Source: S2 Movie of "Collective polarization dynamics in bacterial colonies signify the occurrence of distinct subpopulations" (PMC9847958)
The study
The authors let Neisseria gonorrhoeae assemble into roughly spherical colonies of thousands of cells and use confocal microscopy to follow the membrane potential of the bacteria during early colony development.

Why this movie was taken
It shows one growing colony in three dimensions, to complement single confocal slices. Strain wt green (NG194, expresses sfGFP) in a flow chamber with continuous fresh medium at 37 °C containing the dye TMRM; no antibiotic is mentioned for this recording. TMRM is a cationic dye that accumulates in cells according to membrane potential: brighter means more negative inside (more polarized). The rendering is greyscale; the channel is not labelled but is presumably TMRM. Single panel: a volume rendering in a white box, apparently cropped so that a vertical cut face through the colony is visible. Z-stacks of about 10 µm, 0.2 µm spacing, were taken near the coverslip every 5 min for 2 h (about 25 time points, each repeated over several video frames). Box axes are in µm; full volume 40.57 × 40.57 × 10.20 µm. No clock is printed.

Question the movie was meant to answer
How is the membrane potential signal distributed through the colony in three dimensions, and does this change over time?

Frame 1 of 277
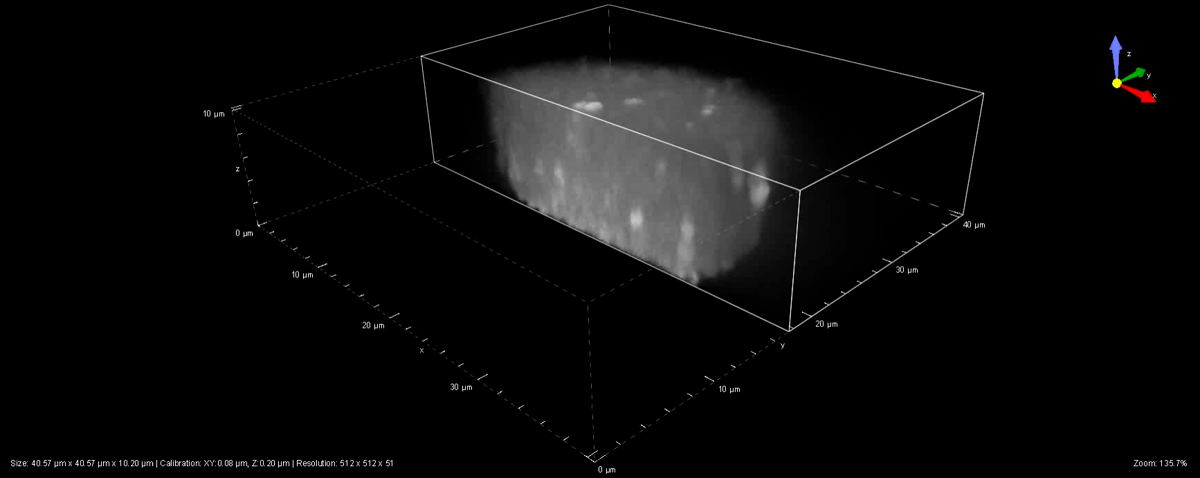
Gonococci, spherical cells under a micrometre across that often sit in pairs, build this colony by pulling on one another with retractile type IV pili. Known physiology says respiration pumps protons out of each cell, and the resulting membrane potential, negative inside, helps power ATP synthesis and transport. TMRM follows that voltage into the cells, so this recording asks whether thousands of packed neighbours polarize alike or differ with depth, as they might once dense respiring cells deplete oxygen and nutrients supplied from the surrounding medium.

At the start, the colony, nearly 30 µm across at its widest on the cut face, is mostly at one moderate polarization: TMRM signal declines only gradually toward the margin, with no distinct core or shell. A few scattered cells or small clusters are brighter, some inside and some near the margin, probably individually hyperpolarized, although extra dye binding or damaged cells could also produce bright spots. Their vertical stretching is mainly axial blur, so they need not be columns of cells. The slightly brighter base may reflect light loss with depth rather than stronger polarization near the coverslip. The absence of any step in the signal suggests that chemical gradients are not yet dividing the colony into electrically distinct zones.

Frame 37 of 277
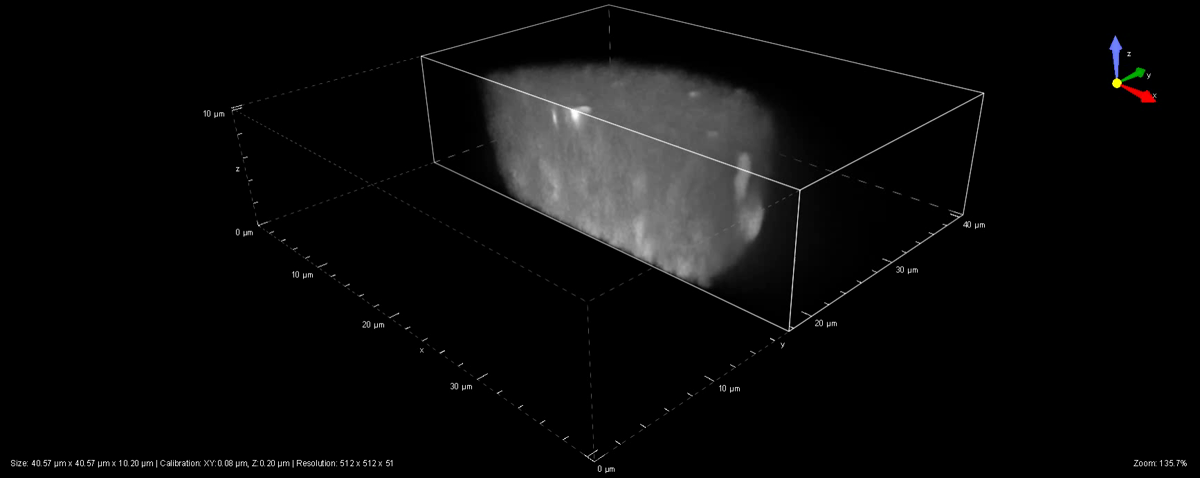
Over roughly the first 15 minutes, the colony as a whole holds its polarization while the identity or position of its brightest cells keeps changing. The bulk TMRM signal stays moderate and fairly even from margin to interior, with no core or shell emerging, so most cells probably still respire enough to sustain a similar voltage.

Against that steady background, a very bright cell or small cluster near the base stands out at about 5 and 10 minutes but is gone from the cut face by 15. Another near the upper face intensifies, then partly fades but persists, and bright cells at the margin change place between stacks. Individual cells may be hyperpolarizing and relaxing within minutes. Equally, gonococcal colonies are known to behave like liquids as pili bind and release, so bright cells could be carried out of the cut plane. Five-minute sampling cannot separate these. Either way, the bright cells do not spread their state to neighbours as a visible wave.

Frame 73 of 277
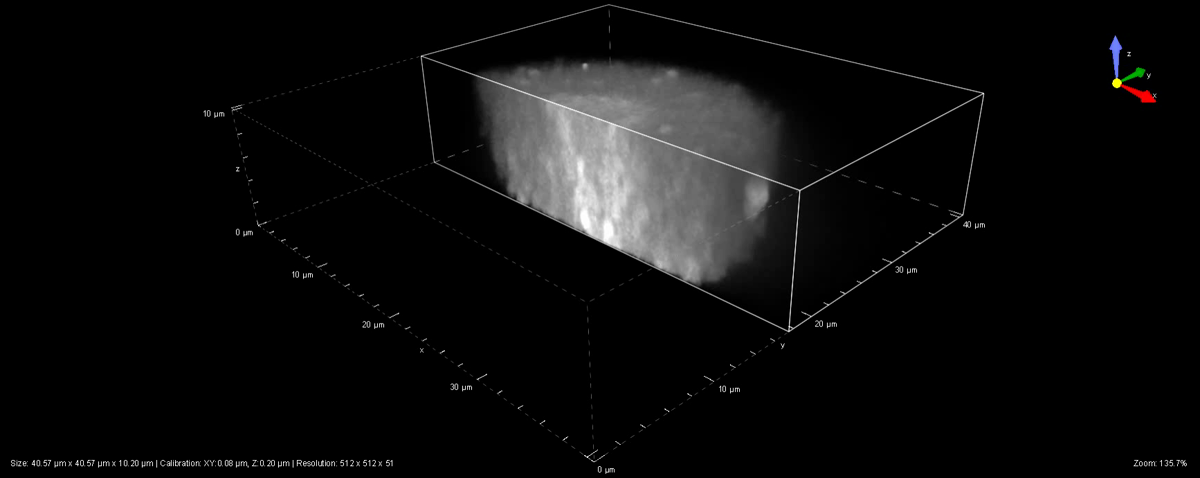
Between about 25 and 30 minutes the colony stops behaving as one electrical population: a group of neighbouring interior cells hyperpolarizes together. TMRM rises by more than half within a single five-minute step across a patch several micrometres wide, lying close to midway between the colony's two flanks, while cells toward the margin stay near their earlier level. The glow reaches the upper face behind the cut, so the change occupies a volume, although axial blur exaggerates its height. Its strongest cells lie near the base, and the patch is uneven, so neighbours differ in degree.

So many cells brightening at once is hard to explain by liquid-like mixing alone. They probably share a local trigger, and the central position favours something that depends on depth, such as oxygen falling below a threshold where the consuming population is deepest, or an ion or metabolite passing between cells; the movie measures neither. Oxygen loss need not raise the voltage: in gonococci it is known to shrink the pH part of the proton motive force (PMC3691265), and a stronger membrane potential could be compensating. Dye unquenching is another possibility. The isolated bright cluster at the margin persists without recruiting its neighbours, which suggests a separate, cell-level phenomenon.

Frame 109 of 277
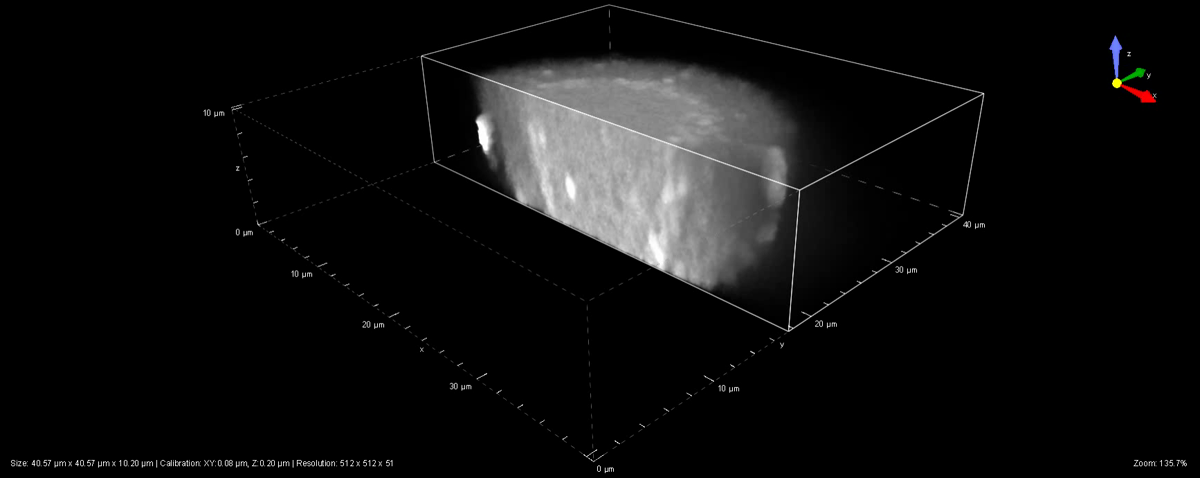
Hyperpolarization now spreads outward through the colony as a thin, moving shell. Over about 15 minutes, the two brightest TMRM bands flanking the interior patch move apart in successive stacks, from about 5 to about 14 µm, with the largest step first. An arc on the upper face, faint at 35 minutes and clear by 45, joins this pattern, so the front probably surrounds the interior. The patch I described at 30 minutes is better read as this shell while still small.

Cells behind the front settle at an even level, below the peak but above that of cells nearer the margin, so the strongest hyperpolarization is transient. The outline widens by only a few micrometres, far less than the shell, so successive cells probably join in rather than bright cells being pushed outward. Small molecules diffuse across several micrometres within seconds, so the front, at about 0.3 µm per minute on each side, may track an oxygen or metabolite threshold shifting outward as consumption rises. Bright marginal clusters flicker separately: one on the narrower-rimmed flank is intense at 35 minutes, dim at 40 and intense again at 45.

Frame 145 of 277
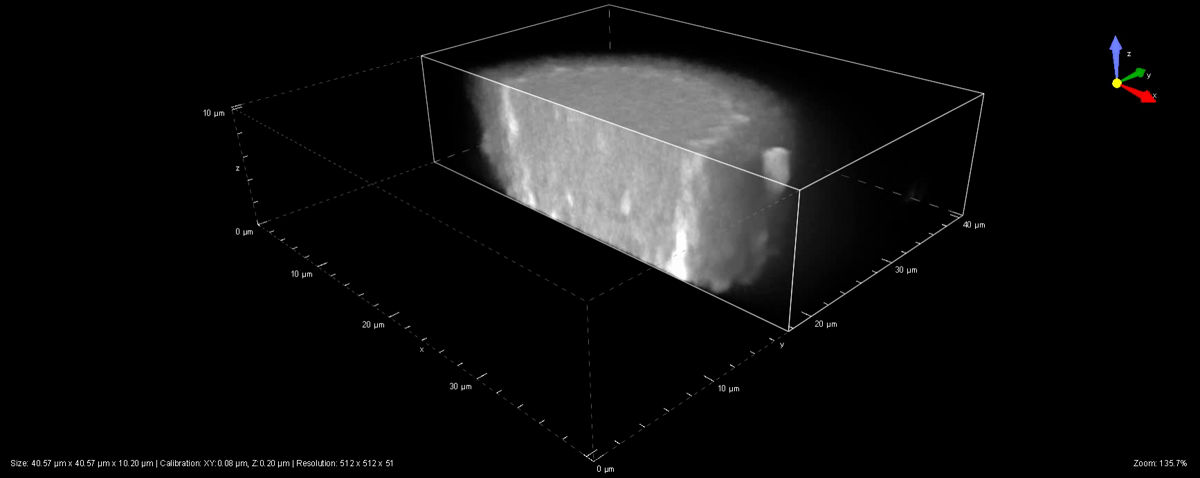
The hyperpolarized shell keeps travelling outward at roughly half its earlier pace, and the population behind it keeps enlarging. Between about 45 and 60 minutes the peak TMRM bands separate from about 14 to 18-19 µm on the cut face. The two flanks do not advance in step: in the last five minutes the front moves mainly on the side with the narrower rim and hardly at all on the other. On the upper face the arc now runs closer to the colony edge and roughly parallel to it. Cells inside it share an even level below the peak, while the less polarized outer rim has thinned.

One bright interior cell or cluster barely shifts from 45 to 50 minutes as the nearby band moves away, weakly supporting a changing state rather than outward transport of bright cells. The slowing would fit a front nearing a limit set by supply from fresh medium, probably oxygen, which this movie does not measure. The very bright marginal cluster fades within five minutes, ahead of the front, so it still looks like a separate phenomenon.

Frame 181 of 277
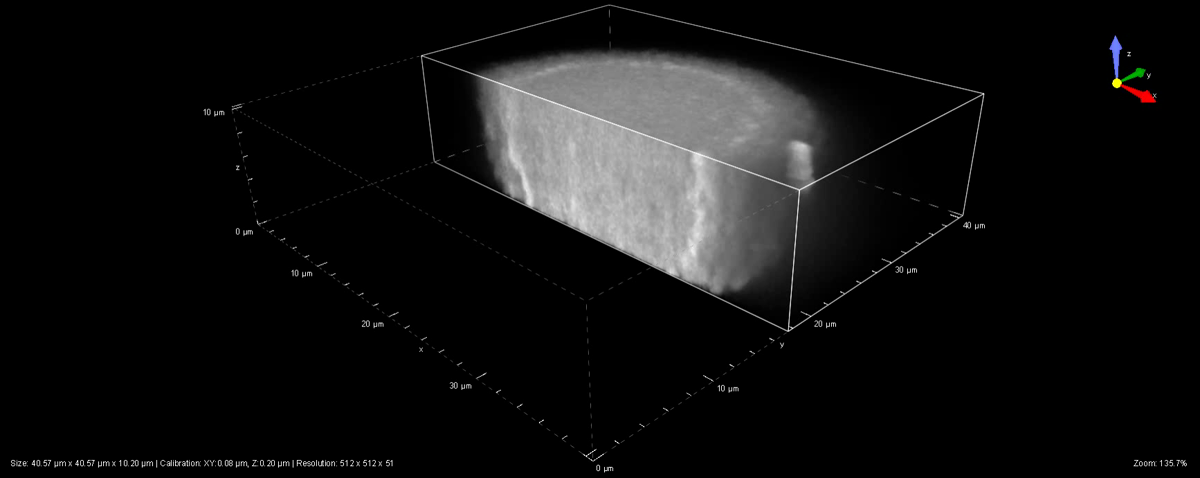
The hyperpolarized front has nearly stalled on the cut face and now looks like a semi-stable boundary between two populations. Between about 60 and 75 minutes its TMRM bands separate by only about 1 µm more, while the arc on the upper face shifts slightly outward. The stack shown for 70 minutes is a repeat of the one at 65, so this rests on two new stacks rather than three. On the upper face the colony margin advances with the arc, so the less polarized rim there scarcely thins after 65 minutes. This continues the slowing: the front probably sits where supply from the medium, perhaps of oxygen, balances consumption, and should move outward mainly as the colony grows.

The rim stays wider on one side, perhaps because neighbouring fluid supplies it unevenly, though flow direction is unknown. Very bright cells at the front's base dim by 75 minutes, leaving a more even band, and an interior bright spot fades into the uniform, moderately polarized core. That is consistent with peak hyperpolarization being temporary, although cells could also leave the plane. The marginal cluster dims, then brightens again, still without recruiting its neighbours.

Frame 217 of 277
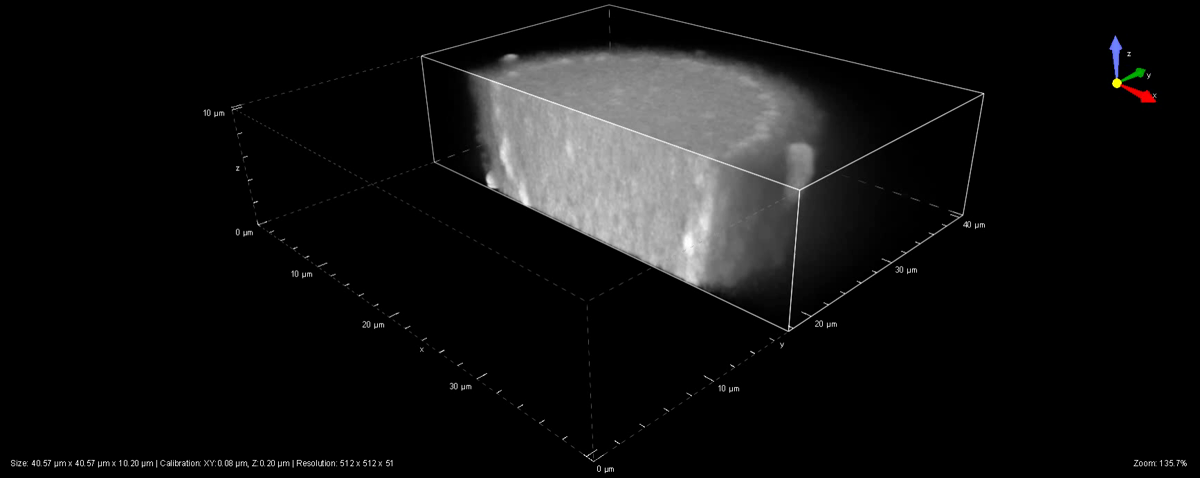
The colony now holds two electrical populations in nearly fixed proportion, with the hyperpolarized shell keeping pace with growth. Between about 75 and 90 minutes the TMRM bands on the cut face separate by a further 1 µm or so, and the colony widens by about as much. Larger back-and-forth shifts of the arc on the upper face are shared by the margin, so the whole colony probably moved; beyond them, the rim there thins only slightly. This strengthens the idea of a boundary held where supply and consumption balance, although the movie still measures no oxygen.

The cells forming that boundary do not all behave alike. The TMRM band becomes patchy, weakens at 85 minutes, then shows distinct bright cells again, so a stable front need not contain permanently hyperpolarized cells. At 80 minutes two cells or clusters near the base are intensely bright, one just inside the front and one at the opposite margin. The first stays bright at 85, when another appears in the rim beside it and the one at the opposite margin has faded. By 90 minutes none stands out as strongly, and none has recruited neighbours. These flashes therefore look separate from the collective front, though dye uptake by damaged cells or movement through the cut plane could also explain them. The core remains largely even.

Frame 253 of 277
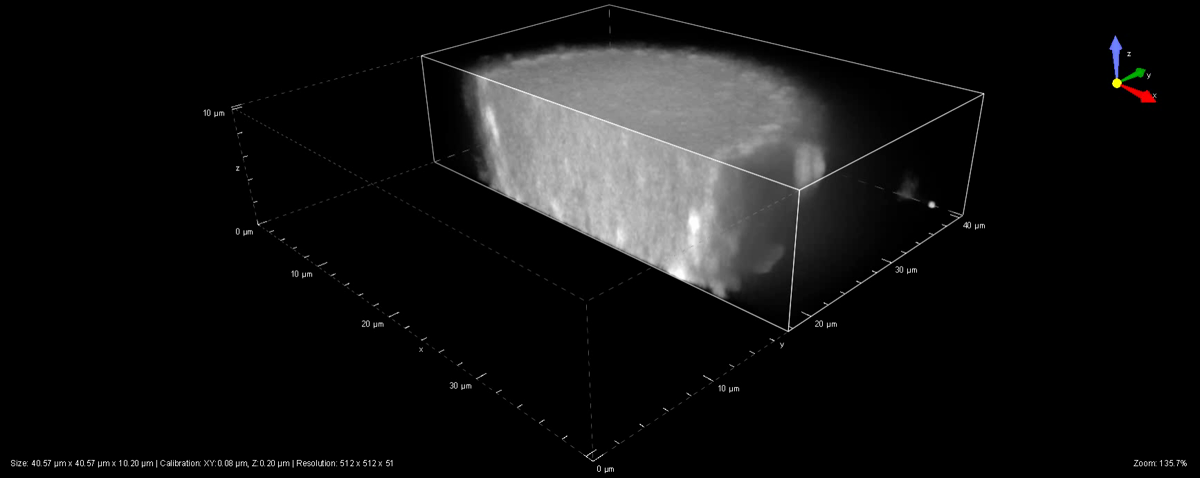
The colony keeps its two electrical populations from about 90 to 105 minutes. Core cells stay evenly and moderately polarized, and the hyperpolarized shell lies little changed between them and the rim. It edges only slightly toward the margin, the bands separating by about another micrometre, too little to call renewed spreading. On the cut face TMRM in its cells keeps shifting: the band is diffuse at 95 minutes, then regains distinct peaks, as expected if cells take turns near a threshold or trade places.

The outer population keeps its polarization too. Rim cells on the wider side look smoother and somewhat dimmer at 100 minutes, but most of their TMRM signal is back by 105, so there is no lasting depolarization there. A very bright cluster in the rim at 95 minutes and another at the core's base at 100 are each transient, without recruiting neighbours. Bright clusters also appear outside the colony. One beyond the upper margin is seen in a single stack, as a drifting satellite would be. A fainter one well away from the colony is visible in the same place at 100 and 105 minutes, so it is more likely a surface-attached group of cells. Some marginal bright spots, including the persistent one, may likewise be loosely attached cells rather than part of the rim.

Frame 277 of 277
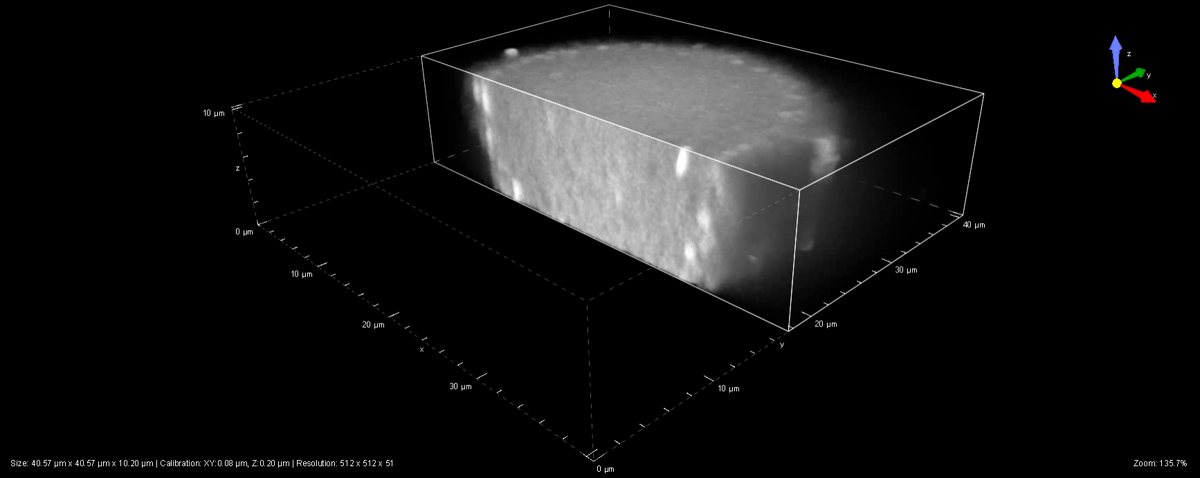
The colony ends the recording, at about 115 minutes, still divided into an evenly polarized core, a thin hyperpolarized shell and a weaker rim. The shell has moved less than a micrometre on each side since 105 minutes, consistent with a front held where supply meets consumption. It is now less continuous: the arc on the upper face is a dotted row of brighter cells, and on the cut face the band breaks into separate bright cells or clusters. The position of the transition therefore seems more stable than the state of any cell in it.

Inside the front, a cell or cluster bright in the core at 110 minutes is faint by 115, when a more intense one appears near the upper face; neither recruits its neighbours. The wider rim is weaker than the core but has not dimmed, and it holds a few faint bright cells. Its lower signal could mean weaker polarization or fewer cells in the light path; the sfGFP signal could tell. Outside the colony, the faint group fades from its fixed place, while a bright object appears at the colony's edge. Only the second looks like a passing satellite; the first could have lost its dye or detached.

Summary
Gonococci hold together by type IV pili and probably keep their membrane potential by respiring, so packed neighbours share and deplete the same medium. TMRM shows most cells moderately polarized, with only a gradual decline toward the margin, for the first 25 minutes, apart from scattered bright cells or clusters. By 30 minutes a group of cells near the colony's centre had hyperpolarized together. This became a thin shell travelling outward, at about 0.3 µm per minute until 45 minutes and half that until 60. Cells left behind it settled at an even level, below the peak but above that of the rim. From about 60 minutes the front slowed to a few hundredths of a micrometre per minute, roughly in step with colony growth. By 115 minutes an even core, a patchy shell and a weaker but persistent rim remained. The colony probably converts, from the inside out, to a second physiological state, with cells hyperpolarizing briefly at the transition. A falling supply of oxygen or another metabolite could set the front's position, but neither was measured.

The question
The movie answers partly: clearly for pattern and timing, not for absolute voltage or cause. Membrane potential signal starts without zones (frame 1), rises in a central patch (frame 73), and becomes a shell seen as two bands on the cut face and an arc on the upper face (frames 109 and 145). The shell then stays near the margin (frames 217 and 277), becoming patchier. The arc joining the bands shows that the front surrounds the core laterally. Whether it closes over the top is unknown, because only about 10 µm near the coverslip was imaged, and axial blur stretches bright cells vertically. Uncalibrated TMRM gives only relative polarization. In flat images from another recording of the study (S3 Movie), several colonies form the same expanding ring, but the core ends about level with the rim beside it, so the raised core seen here may partly reflect the rendering.

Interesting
1. The front slows and then keeps a similar distance from the margin after about 60 minutes. This could mark a threshold where supply meets consumption. In the S3 Movie the largest colony forms its ring first and smaller ones later, which fits a depth limit. I am fairly sure of the slowing, unsure of the cause: oxygen loss is known to shrink the pH part of the gonococcal proton motive force (PMC3691265), so hyperpolarization could be compensation. Changing oxygen or flow mid-recording, with an oxygen sensor, should move the front if oxygen sets it.

2. Isolated cells or clusters brighten and fade, in core and rim, without recruiting neighbours. Some last one stack; others stay bright for 10 to 20 minutes. They could be individual voltage changes, damaged cells taking up dye, or cells crossing the cut plane. In another recording of the study with one-minute sampling (S1 Movie), one cell of a bright pair loses TMRM and regains it a minute later, in place and still sfGFP-positive, so reversible voltage changes in single cells are likely for some. Imaging every few seconds with sfGFP tracking and a viability dye would show how many.

3. The front is asymmetric. The rim stays several micrometres wider on one flank for the whole second hour, without lasting dimming there. The asymmetry is clear, its cause is not: that flank may be better supplied by flow, or its cells may be more loosely packed. Reversing the flow should swap the sides if supply matters, and the ratio of TMRM to sfGFP would distinguish weak polarization from few cells.

